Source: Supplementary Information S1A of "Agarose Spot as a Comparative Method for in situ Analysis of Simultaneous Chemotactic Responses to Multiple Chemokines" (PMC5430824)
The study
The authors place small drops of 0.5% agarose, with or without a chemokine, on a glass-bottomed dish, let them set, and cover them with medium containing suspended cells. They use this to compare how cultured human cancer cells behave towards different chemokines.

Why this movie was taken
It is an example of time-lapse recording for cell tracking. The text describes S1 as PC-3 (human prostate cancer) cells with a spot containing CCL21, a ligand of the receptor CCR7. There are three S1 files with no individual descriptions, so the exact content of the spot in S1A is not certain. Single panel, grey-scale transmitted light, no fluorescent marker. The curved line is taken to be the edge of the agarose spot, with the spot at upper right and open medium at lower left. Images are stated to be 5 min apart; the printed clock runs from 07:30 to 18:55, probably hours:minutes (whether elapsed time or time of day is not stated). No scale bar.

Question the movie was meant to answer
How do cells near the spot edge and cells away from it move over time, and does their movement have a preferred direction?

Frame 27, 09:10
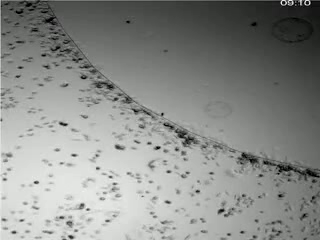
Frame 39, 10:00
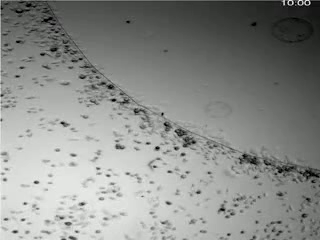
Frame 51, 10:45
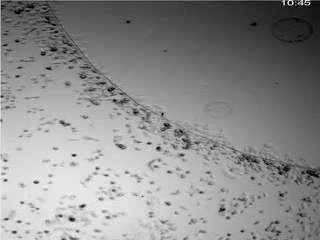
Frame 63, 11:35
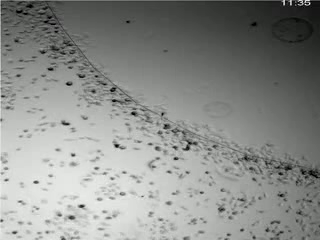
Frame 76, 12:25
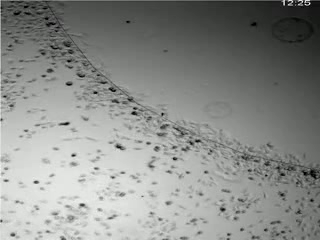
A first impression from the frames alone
The advance under the gel appears to slow with time, more like dispersal than steady attraction. Seen: projections first cross the edge at about 09:00. Flattened cells are about one to two cell lengths inside by 10:45, two to three by 14:20, and three (four beside the crowded stretch) by 18:55. Later gains are small although the free space ahead stays empty. Inference: a front that slows roughly with the square root of time is expected from random spreading out of a crowded source, whereas steady chemotaxis would hold its speed. A fading CCL21 gradient, growing confinement deeper under the gel, or depletion of the border clumps would also slow it. The depths are eye estimates, so the time law is untested, but it could help test attraction against dispersal.

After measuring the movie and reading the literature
Cells under the gel show little clear slowing
In the one experiment filmed, prostate cancer cells filled the space under a CCL21-loaded agarose drop at an irregular, nearly steady average pace for about ten hours, with mild slowing possible, and the movie alone cannot say whether attraction or random spreading set that pace.

The decisive tests cannot be run here: there is no movie of an empty or CCR7-blocked spot, and CCL21 was never imaged. This is one field of one experiment.

Cells do move under the gel along the whole border and the space ahead stays empty. Whether they slow is less clear than the first reader suggested. The tracking movie S1B shows the same field from 04:00 to 19:00 with one frame every five minutes. After correcting stretched pixels, mean depth rose from 4.5 at 08:00 to 10.0 at 12:00, 15.3 at 16:00 and 18.3 near the end. A line fitted the border-wide mean better than a square root in 12 of 12 overlapping tests, but in only 14-17 of 24 single sectors. Speed wandered between 0.8 and 1.7 pixels per hour without a steady fall. Planted linear and square-root fronts were told apart in 8 of 8 cases, but a planted mildly slowing front was called linear, so mild slowing would escape this test.

Several measurements go the other way. Sixteen of 24 sectors were slower late than early, with a mean ratio of 0.69 whose interval includes both laws; a different early window gave 12 of 24 and 1.11. The leading tip was undecided, with square root better in 5 of 12 tests, and the sparsest outer contour favoured square root. S1A alone gave exponents of 0.65-0.75. That outer edge, which jumps before 11:00 and then stalls, is probably what the reader noticed. It moves on again after 15:00, as do two of seven separable author tracks.

The inference to dispersal rather than attraction is not supported. In the paper's other dishes almost no cells enter chemokine-free spots, and a CCR7 antagonist cuts CCL21 entry to about a quarter. Ten edge cells chosen by the authors point inward. This shows chemokine dependence, but CCL21-stimulated random movement remains possible. A front curve alone cannot decide, as scratch-assay work has shown.

A tension remains, as inference. The paper's 10 kDa dextran gradient is nearly flat at 250 minutes. If the clock counts hours since plating, cells enter after that and continue for ten hours. Bound CCL21, a self-made gradient or stimulated motility with crowding could explain this; none was tested, and no front density peak like that in Dictyostelium appears.

The paper reports average speed and direction, not a time course. What is new is therefore one front-depth curve. The useful next step is the same measurement on empty, blocked and uniform-CCL21 dishes.

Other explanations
1. Dispersal from a crowded edge, with motility raised by CCL21: about 25%; without any chemokine effect, under 5%. For: tip and 7% contour, border clumps disperse (medium-side dark fraction 0.33 to 0.20), ratio CI includes square root. Against: border-wide fits; near-zero entry into chemokine-free spots; inward tracks. 
2. Real mild slowing (fading gradient, confinement, depleted border) added to any cause: about 50%. For: 16 of 24 sectors slower late, S1A exponents 0.65-0.75. Against: CI reaches 1; 12 of 24 and ratio 1.11 with a different early window. A fading imposed gradient is a poor cause if the clock is hours since plating, because dextran is nearly flat at 250 min (Fig 2D). 
3. Crowding or contact guidance away from the border: about 15% as main cause; untested. 
4. Self-generated CCL21 gradient: about 5%; occupancy falls smoothly with depth and shows no front peak, but occupancy is not a cell count. 
5. Focus/detection artefact creating the linear shape: about 10%. Excluding the 15:30 jump, or stopping before it, keeps the order for border-wide depth, but faint deep cells may still be missed. 
The percentages for 2 and 5 overlap with the others.

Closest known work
PMC5430824 (opened), nearest: same movie; average speed and direction for ten chosen cells. Left as new: only a front-depth time course from one field. 
PMC10605981 (opened, passages): agarose spots with vesicles; HUVEC tracked for 12 h, inward only at the border of loaded spots; endpoint distances and areas; no front-time law in the passages read. 
PMC4208362 (opened, first part): scratch-assay leading-edge data fit many motility and proliferation rates; shows why a front curve alone cannot give the mechanism. 3T3 cells, no gel. 
PMC4794234 (opened, passages): Dictyostelium under agarose with uniform folate, self-generated gradient and front density peak; no peak seen here. 
PMC8467839 (search result only): abstract reports constant collective migration velocity in agarose channels.

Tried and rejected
S1A alone as the data (near-repeats, late baseline), kept as a check. First synthetic fronts outran the pasted cells and lowered exponents; repeated shallower. Late/early ratio as a test of the law: too imprecise and dependent on the window. Connected tip: undecided. 50%-occupancy contour plateaus at 16 px from 16:00; it moves in 2 px steps and gives linear rms 0.85 vs square root 1.06, exponent 0.72. Overlaid tracks could not all be separated. A stronger statement in my first draft, that the square root was far worse everywhere, was dropped after the sector count.

